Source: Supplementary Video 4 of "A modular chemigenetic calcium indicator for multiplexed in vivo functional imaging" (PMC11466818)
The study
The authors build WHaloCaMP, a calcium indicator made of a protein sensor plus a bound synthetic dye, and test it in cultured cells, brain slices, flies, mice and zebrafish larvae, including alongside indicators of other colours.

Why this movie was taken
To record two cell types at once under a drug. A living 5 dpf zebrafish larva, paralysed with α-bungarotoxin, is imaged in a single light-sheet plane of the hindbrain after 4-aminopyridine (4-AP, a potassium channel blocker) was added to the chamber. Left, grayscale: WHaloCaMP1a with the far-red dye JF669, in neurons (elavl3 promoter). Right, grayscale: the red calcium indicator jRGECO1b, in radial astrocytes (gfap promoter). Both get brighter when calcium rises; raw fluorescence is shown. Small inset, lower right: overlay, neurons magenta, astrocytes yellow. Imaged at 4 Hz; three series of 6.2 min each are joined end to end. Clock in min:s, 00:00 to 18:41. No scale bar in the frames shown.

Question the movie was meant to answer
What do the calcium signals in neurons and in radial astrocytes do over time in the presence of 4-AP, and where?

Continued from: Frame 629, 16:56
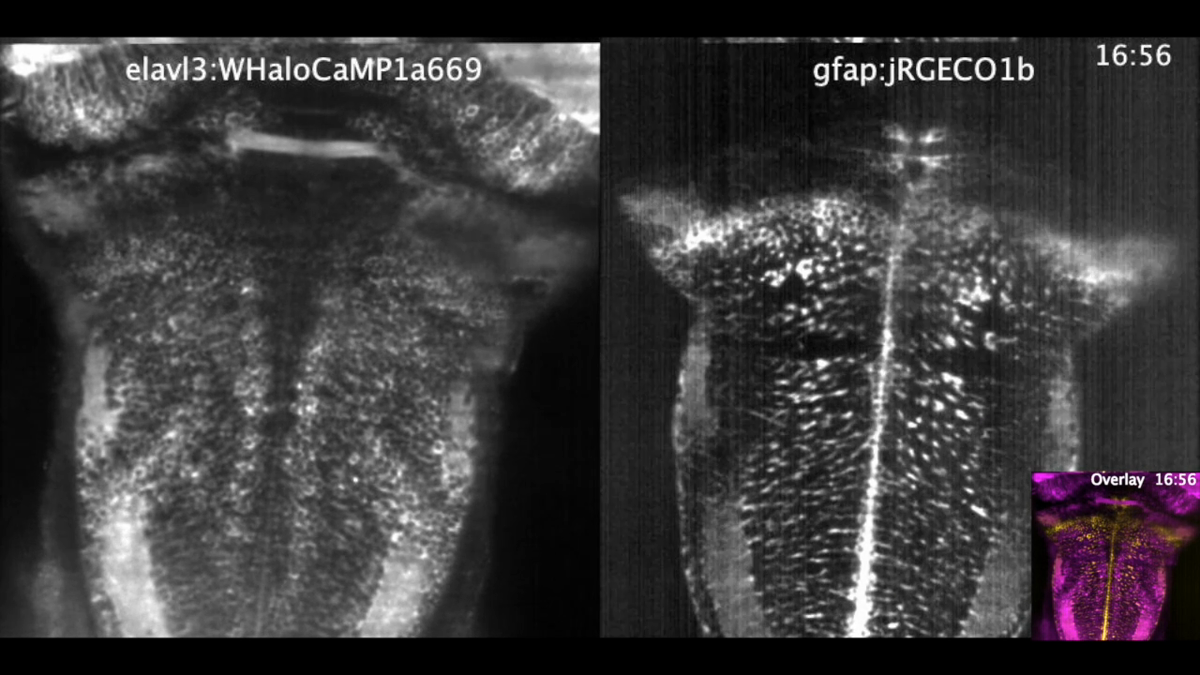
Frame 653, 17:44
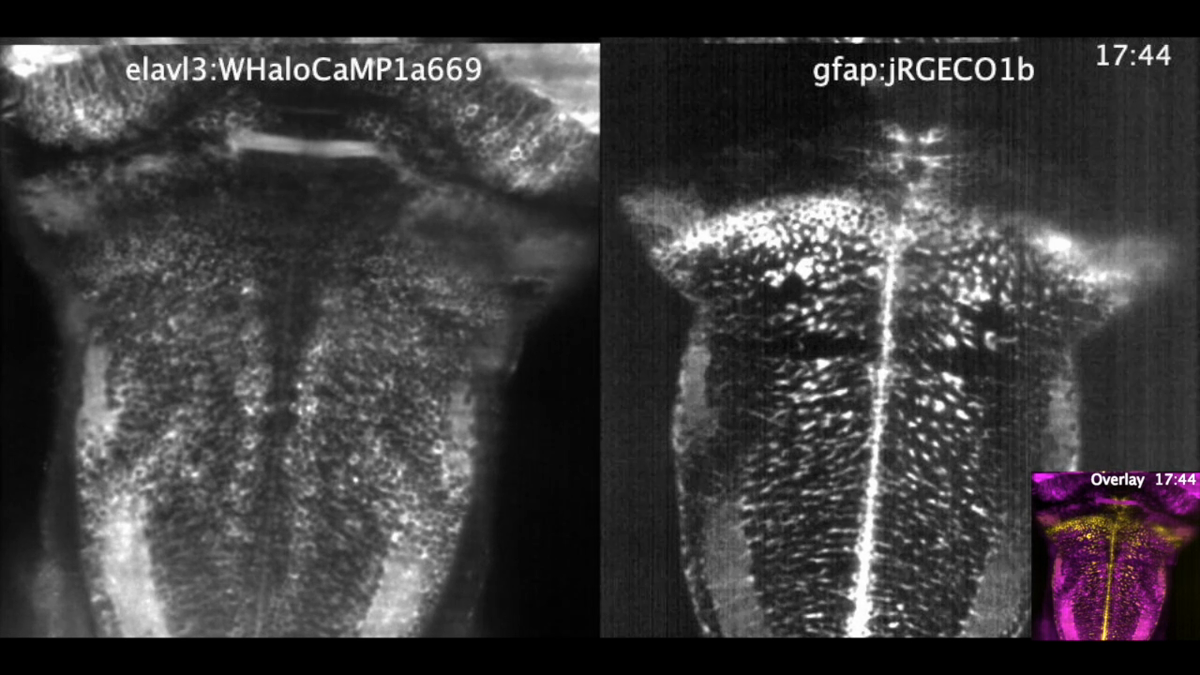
Radial astrocytes stay in a raised calcium state and add further rises to it, ending in one that is strongest along the front edge. From 17:00 to 17:08 jRGECO1b rises in the outgoing processes and in the midline seam, especially its rear part, with little change in the front corners. A small rise at 17:16–17:20 in one front corner and the honeycomb eases by 17:28. Between these events the processes remain more than a third above their early resting level.

At 17:36 the honeycomb on one side brightens strongly with its neighbouring corner, and it peaks by 17:44. On the opposite side a compact lateral patch appears at 17:36 and intensifies, while the nearby honeycomb rises less. The front end of the seam climbs from 17:36 to 17:44, joining last again. The processes around the dark gap gain only modestly, perhaps because they were already high. A broad trigger is probably filtered by local differences in transmitter release, receptor density or store loading.

Neurons show only faint changes in the paramedian columns, about 1–2%, and none in the front lateral neuropil. The timing of these glial rises can no longer be tied to a visible neuronal burst in this plane.

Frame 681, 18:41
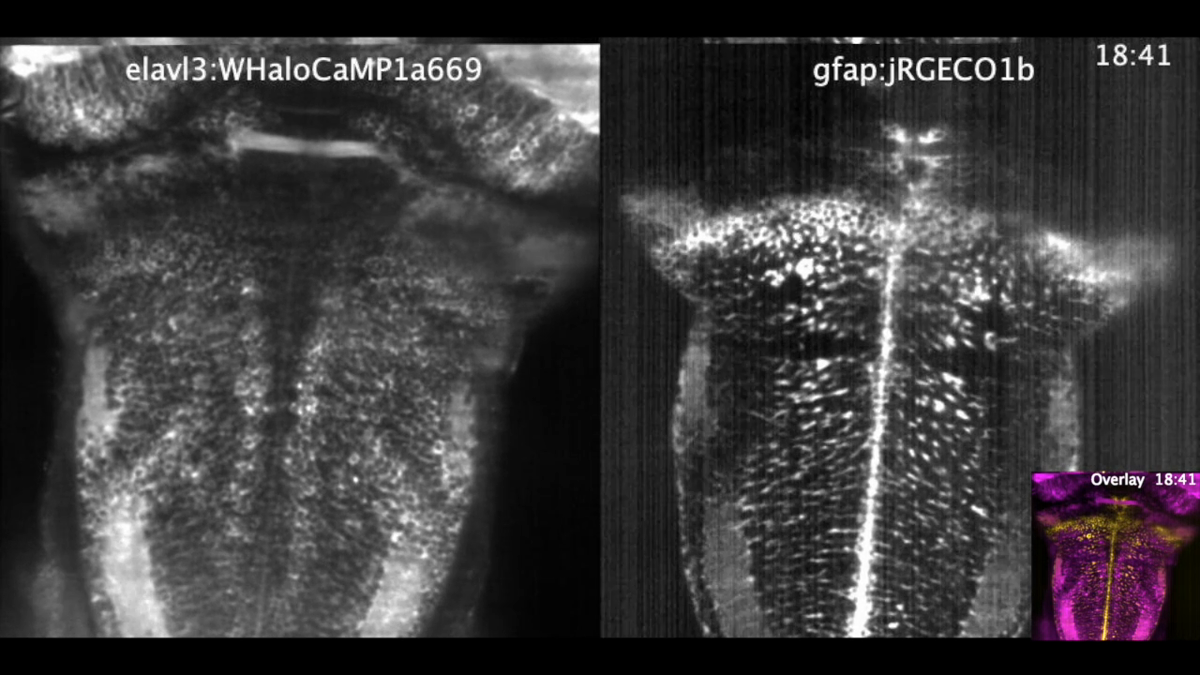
Radial astrocytes end the recording with sustained high calcium and still-recurring rises at the front. jRGECO1b falls along the front edge and seam to about 18:00, but the outgoing processes stay about 50% above their early resting level. At 18:08–18:12 calcium rises again, most strongly in the compact lateral patch and nearby processes on the side where the honeycomb had responded less at 17:44, then eases by 18:20. The favoured side therefore changes between events, so fixed differences in receptors or stores cannot alone set the pattern. By 18:36–18:41 the honeycomb, the corners and the front of the seam rise once more, and the fine front midline processes reach their highest level of the movie.

Neurons show one small burst at 17:48, about 4% in one paramedian column, with little in the lateral neuropil. Over the whole recording, neuronal bursts in these places came a few seconds before the earlier glial responses, then shrank as glial calcium became sustained. Astrocytes may now be kept active by sources outside this plane, or may be restraining the neurons: in larval zebrafish, astroglial ATP, converted to adenosine, suppresses hindbrain activity (PMC12265949). Bleaching could also hide part of the neuronal activity. With no drug-free period in this recording, causation by 4-AP remains inferred.

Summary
Neurons and radial astrocytes share the hindbrain: astrocytes line the midline and send processes outward to synapse-rich neuropil. By blocking potassium channels, 4-AP should prolong neuronal spikes and increase release of transmitter and potassium, which can raise astrocyte calcium.

Neurons change in small, local bursts, not a tissue-wide surge. Two columns beside the midline fire alone early, then take turns from 02:32 to about 06:12, while astrocytes hold only a modest rise. From about 07:36 the columns and the front lateral neuropil burst together, by roughly 3–9%, and astrocytes respond within seconds: near 09:04, 10:40, 12:20 and 13:04 strongly, with weaker responses between. Lateral endings rise about 4 s after neurons, outgoing processes about 8 s and the midline seam about 12 s.

Early responses clear to rest within tens of seconds. From about 14:40 they crowd together and recruit the midline strongly; after 16:20 processes stay some 40–50% above rest to the end, with further rises at 17:44, 18:08 and 18:36. Visible neuronal bursts shrink meanwhile.

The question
The movie answers this largely. Astrocytes: weak rise, repeated transients, then sustained elevation, strongest in the front corners, outgoing processes, medial front edge and finally midline seam; the lateral neuropil joins only the earlier responses. Neurons: brief bursts in the paramedian columns and lateral neuropil that precede astrocyte responses from about 08:30 to 13:20. 08:32, 09:04, 10:40, 12:56, 15:04 and 16:28 show this best.

Limits: frames compared are 4 s apart in one plane; joins near 06:14 and 12:28–12:32 probably hide pauses; WHaloCaMP1a loses about 15% over the movie, probably by bleaching; late neuronal changes at the front edge and midline are mostly leakage of the glial signal. The paper's drug-free recording (Supplementary Video 3) shows sparse, mostly one-sided column bursts but no such astrocyte transients in 6.2 min, which supports an effect of 4-AP without proving it.

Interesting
1. Small neuronal bursts precede large glial responses. Before generalised seizures caused by another convulsant in larval zebrafish, neurons synchronise only locally, the glial network is highly active, and glial bursts follow neuronal ones (PMC6707163). The order here is fairly certain, the causal link is not. Blocking synaptic release, or α1-adrenergic and glutamate receptors in turn, would test it.

2. The two columns switch from alternating to firing together. They resemble the turning region, whose sides probably inhibit each other (PMC4841782). Early alternation is clear; later shared firing is moderately certain, since one side usually dominates. Recording marked GABA and glutamate neurons before and during 4-AP would test whether crossed inhibition fails.

3. Glial calcium becomes sustained as neuronal bursts shrink. Astroglial ATP and adenosine could suppress neurons (PMC12265949), or bleaching and activity outside the plane could explain it; confidence is low. An adenosine-receptor blocker and a calcium-insensitive reference would separate these.

